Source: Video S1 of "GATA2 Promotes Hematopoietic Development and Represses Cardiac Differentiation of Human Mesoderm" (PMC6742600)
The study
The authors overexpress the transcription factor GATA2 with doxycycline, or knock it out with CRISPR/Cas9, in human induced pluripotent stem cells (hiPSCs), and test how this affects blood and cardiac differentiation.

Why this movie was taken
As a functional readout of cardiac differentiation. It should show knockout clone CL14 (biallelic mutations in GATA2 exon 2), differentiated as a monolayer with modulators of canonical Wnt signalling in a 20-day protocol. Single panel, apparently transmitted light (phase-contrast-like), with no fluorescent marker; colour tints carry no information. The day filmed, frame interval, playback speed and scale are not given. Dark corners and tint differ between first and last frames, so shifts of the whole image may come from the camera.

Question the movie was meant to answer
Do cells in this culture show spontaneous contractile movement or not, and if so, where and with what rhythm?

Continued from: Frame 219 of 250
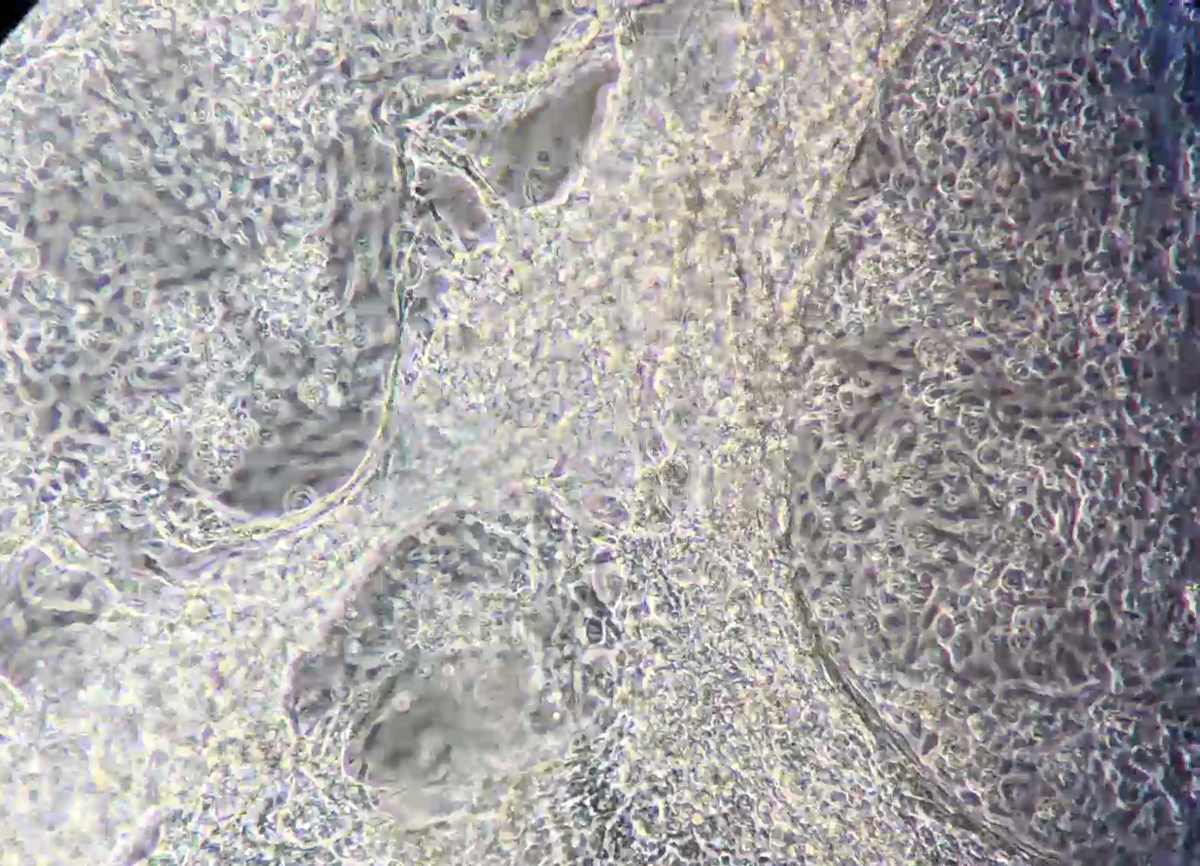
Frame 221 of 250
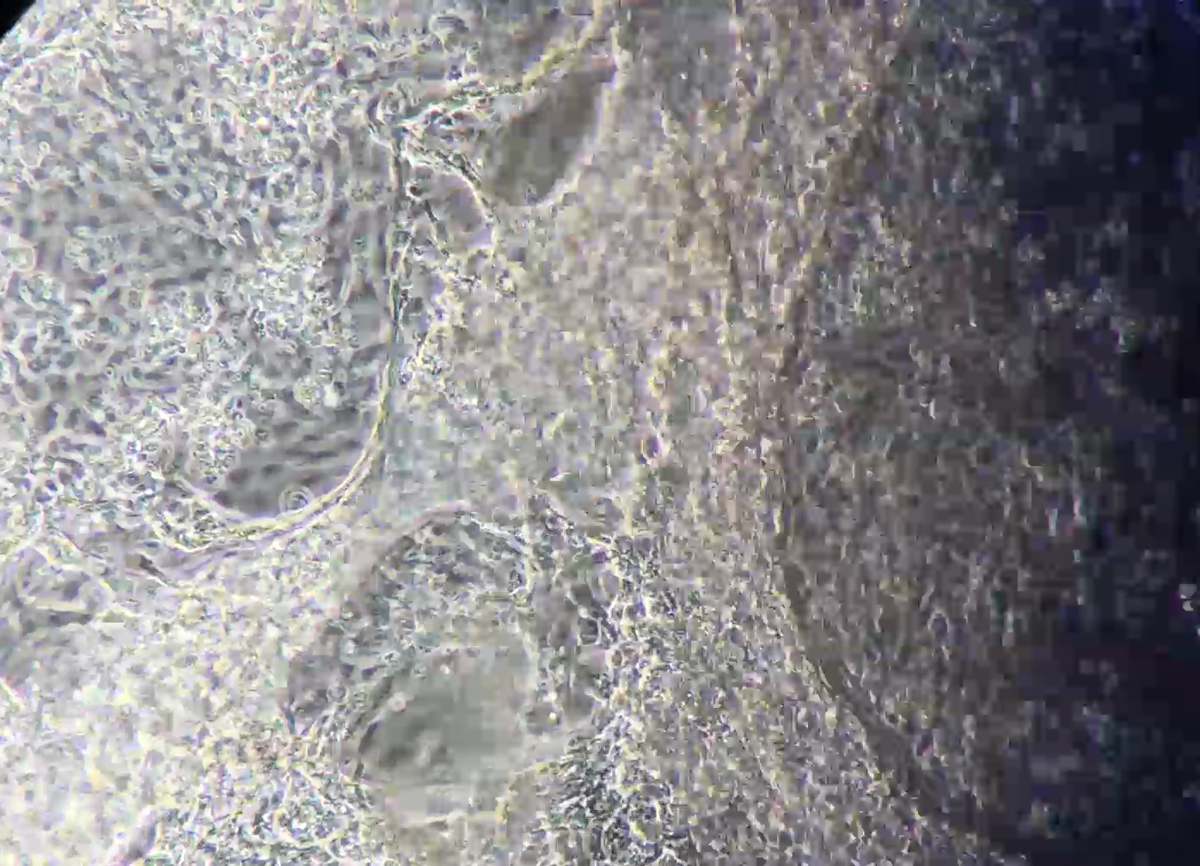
The pull toward the opposite flank is almost over. The neck moves only slightly farther that way and the rest of the cord is nearly still, so the branch outside the rounded pocket has probably reached close to its full shortening. Most of the shift across the field is shared by the whole culture and is dish or camera movement. No return is visible yet.

Muscle cells in the branch would now be near the balance between crossbridge force and the elastic pull of stretched tissue. The broad flank's cells lose their outlines because illumination falls and compression smears them; this does not mean that they contracted or detached. The pocket's more angular rim coincides with that darkening and is not evidence of a new pull.

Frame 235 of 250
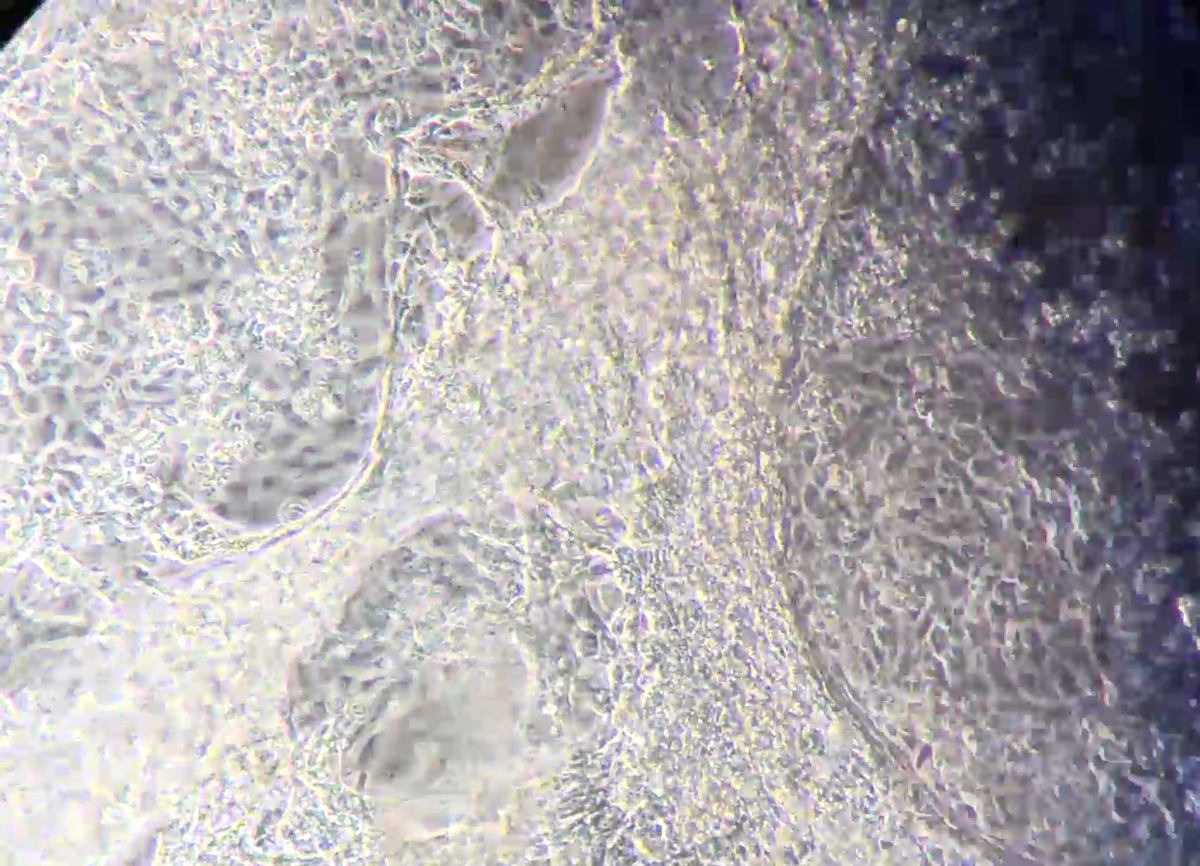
The cord reaches its turning point and begins to relax. The neck is farthest toward the opposite flank around frame 226, again about 63 frames after its last extreme, and then starts back toward the broad flank. The branch outside the rounded pocket begins to regain area, and the lower cord goes on stretching. A large movement of the whole field, shared by both flanks, hides much of this from the eye.

The slow reversal fits calcium clearance in the branch, with stretched cord and anchored surroundings restoring length. There is no new contraction here. The broad flank's closely packed, partly elongated cells keep their spacing as they shift, so they had not detached and give no sign of contracting themselves. Four turning points at almost equal intervals make the rhythm regular for as long as the film has run.

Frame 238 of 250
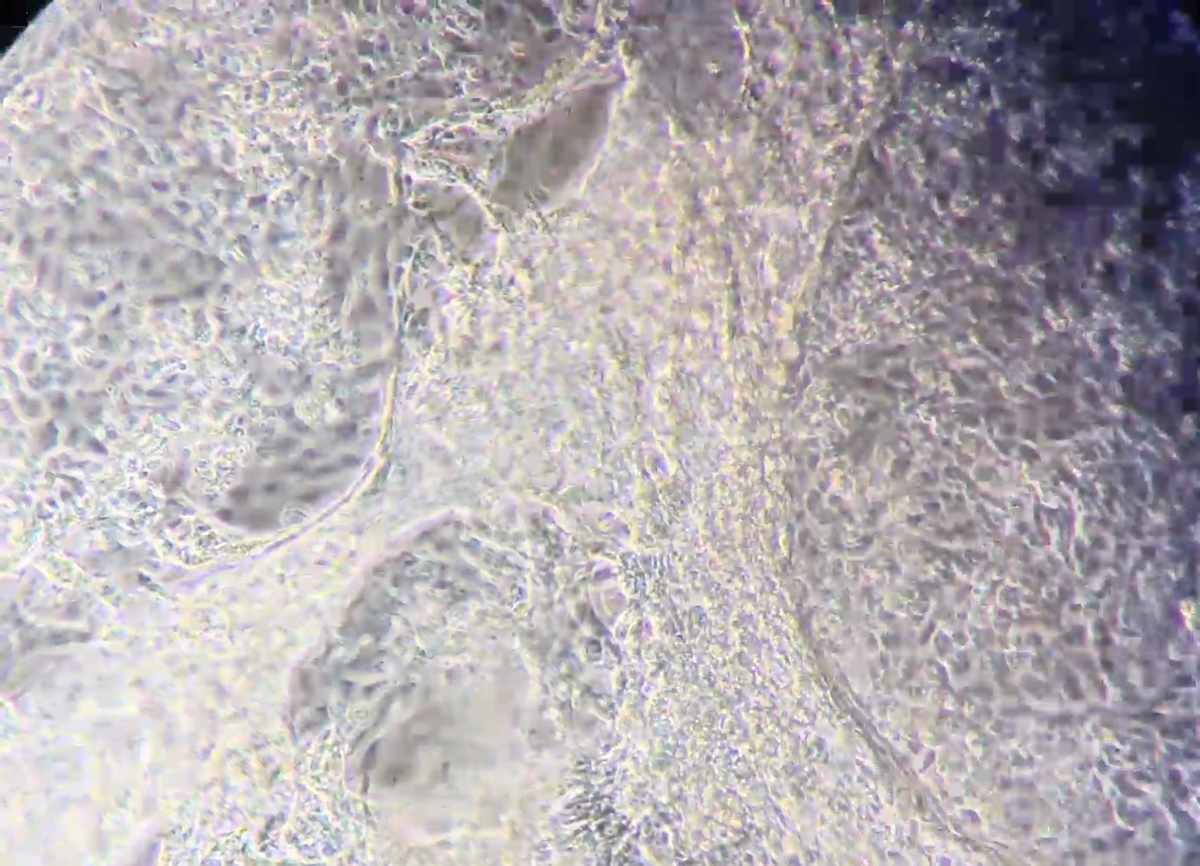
The cord keeps relaxing: the neck and upper cord move a little farther back toward the broad flank, and the branch outside the rounded pocket and the lower cord both continue to lengthen. Recognisable cells in both flanks hold still once the shared shift is removed, so this is local.

The movement is part of the slow return and not a new active stroke, because no part of the cord shrinks appreciably while it happens, and the same return followed each earlier pull at this point in the cycle. It is best explained by muscle cells clearing calcium while elastic tissue restores length. Its abrupt appearance in one step may partly reflect the video refreshing. The broad flank's brighter, clearer cells are an optical effect.

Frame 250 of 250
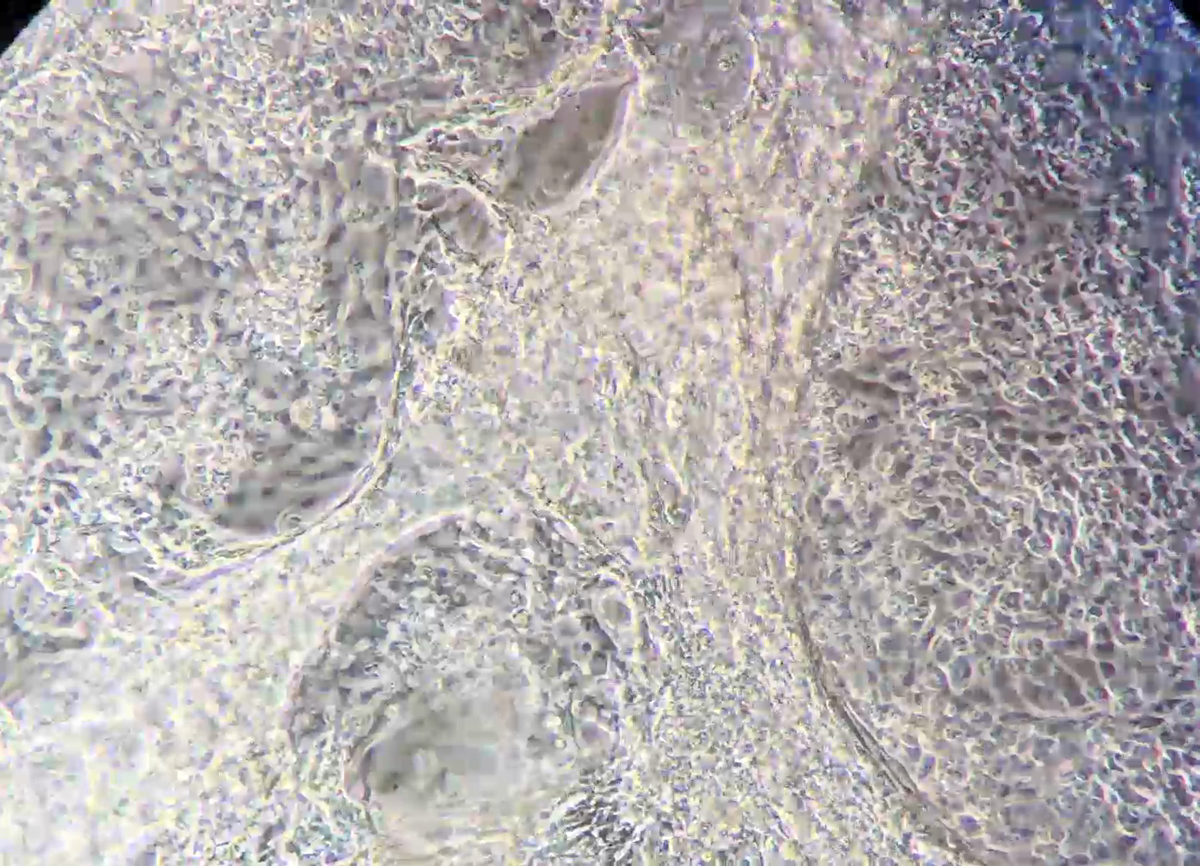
The cord finishes relaxing and then begins another contraction at its lower end. The neck and upper cord drift back toward the broad flank until about frame 244. The lower cord, by then fully stretched, then loses about 9% of its area in six frames, pulling the tissue beside the rounded pocket strongly down toward it and drawing out the neck, where the oblique line is sharp. Flank cells hold still. The fading of the border's upper line is probably a video effect.

The lower cord has now started contractions near frames 51, 116, 180 and 245, so the culture beats regularly about every 64 frames, and each completed wave runs from the lower cord through neck and upper cord to the branch. That shows spontaneous, coordinated contractile tissue in these presumed knockout cells, most likely cardiomyocytes. The flanks are passive. The rate in seconds is unknown, the pacemaking cells probably lie at or beyond the cord's lower end, and without a cardiac marker or control the effect of GATA2 loss cannot be judged.

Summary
Human iPSC descendants have formed a thick, branching cord around pockets of thinner tissue, flanked by flatter sheets that stay anchored. The cord beats. Every 64 frames or so a wave of shortening starts in the lower cord beside the rounded pocket, passes through the neck and upper-middle cord, and appears last in the branch outside the pocket. Each region loses roughly 6–14% of its area and then relengthens. In muscle cells, calcium engages crossbridges, coupled neighbours pass excitation on, and calcium clearance lets stretched tissue recoil.

The film opens as one wave is ending: the upper-middle cord is short and the branch contracts around frames 13–25, dragging the neck toward the opposite flank until about 36. The lower cord starts new contractions near 51, 116, 180 and 245. Shortening is fastest near 55, 120 and 184 in the lower cord, 61, 126 and 190 in the neck, 64, 129 and 192 in the upper-middle cord, and 79, 141 and 206 in the branch. The neck is farthest toward the opposite flank at about 36, 99, 163 and 226, then returns slowly. Flank cells keep their spacing throughout. Shared shifts of the field, largest around 50–70, 140–163 and 221–238, are dish or camera movement.

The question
Yes. The culture shows spontaneous contractile movement with a regular rhythm of one beat about every 64 frames: three complete cycles and the start of a fourth. Tissue one cycle apart is almost superimposable, and the rhythm is absent from the flanks. Movement is confined to the cord, neck and branch, with a largest swing at the neck of about a tenth of the cord's width. The quick loss of area in each region is the active stroke and the slower regain is relaxation or passive stretch. The wave enters from the lower end, so the pacemaking site is probably there or beyond the field.

The rate per minute is not known, because neither frame interval nor playback speed is given; at an ordinary 30 frames per second in real time it would be about 28 beats per minute. Of the paper's other two movies, one shows brief twitches 64–65 frames apart and the other no measurable rhythmic movement. Cardiac identity is inferred from movement and protocol, and without a matched unedited control this movie cannot show what GATA2 loss changed.

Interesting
1. The contraction travels slowly. It takes about 9–16 frames to pass along the visible cord and about 15 more to reach the branch. Control hiPSC-cardiomyocyte monolayers conduct at about 9–11 cm/s (PMC7844414), which would cross a field of around a millimetre within one ordinary video frame. Slowed playback, poor coupling, a winding path or stretch-triggered firing could explain this; smooth-muscle-like cells, whose calcium waves in embryonic gut travel at well below 1 mm/s (PMC11458798), are another possibility. Confidence is high for the order and low for the cause. Calibrated voltage or calcium imaging, with troponin T and smooth-muscle staining, would decide.

2. To-and-fro motion comes from regions taking turns. The neck is pulled toward the lower cord, then upward, then toward the branch, while resting regions are stretched. Confidence is high for the sequence. The delay before the branch contracts could be slow conduction or mechanical triggering; a gap-junction blocker or a cut at the neck would separate these.

3. The fold beside the pocket follows the beat. It is clearest when the neck is pulled down or bunched and fades when the neck is drawn toward the opposite flank, so it marks tissue compliance more than light. Confidence is moderate, because darkening also sharpens it. Fixed-focus imaging with stiffness mapping would test this.

4. Contractile cord and passive flanks may be different tissues. Flank cells show no contraction of their own, through different fate or firm anchorage. Confidence is high for their passivity and low for its cause; staining for cardiac, fibroblast and endothelial markers would help.

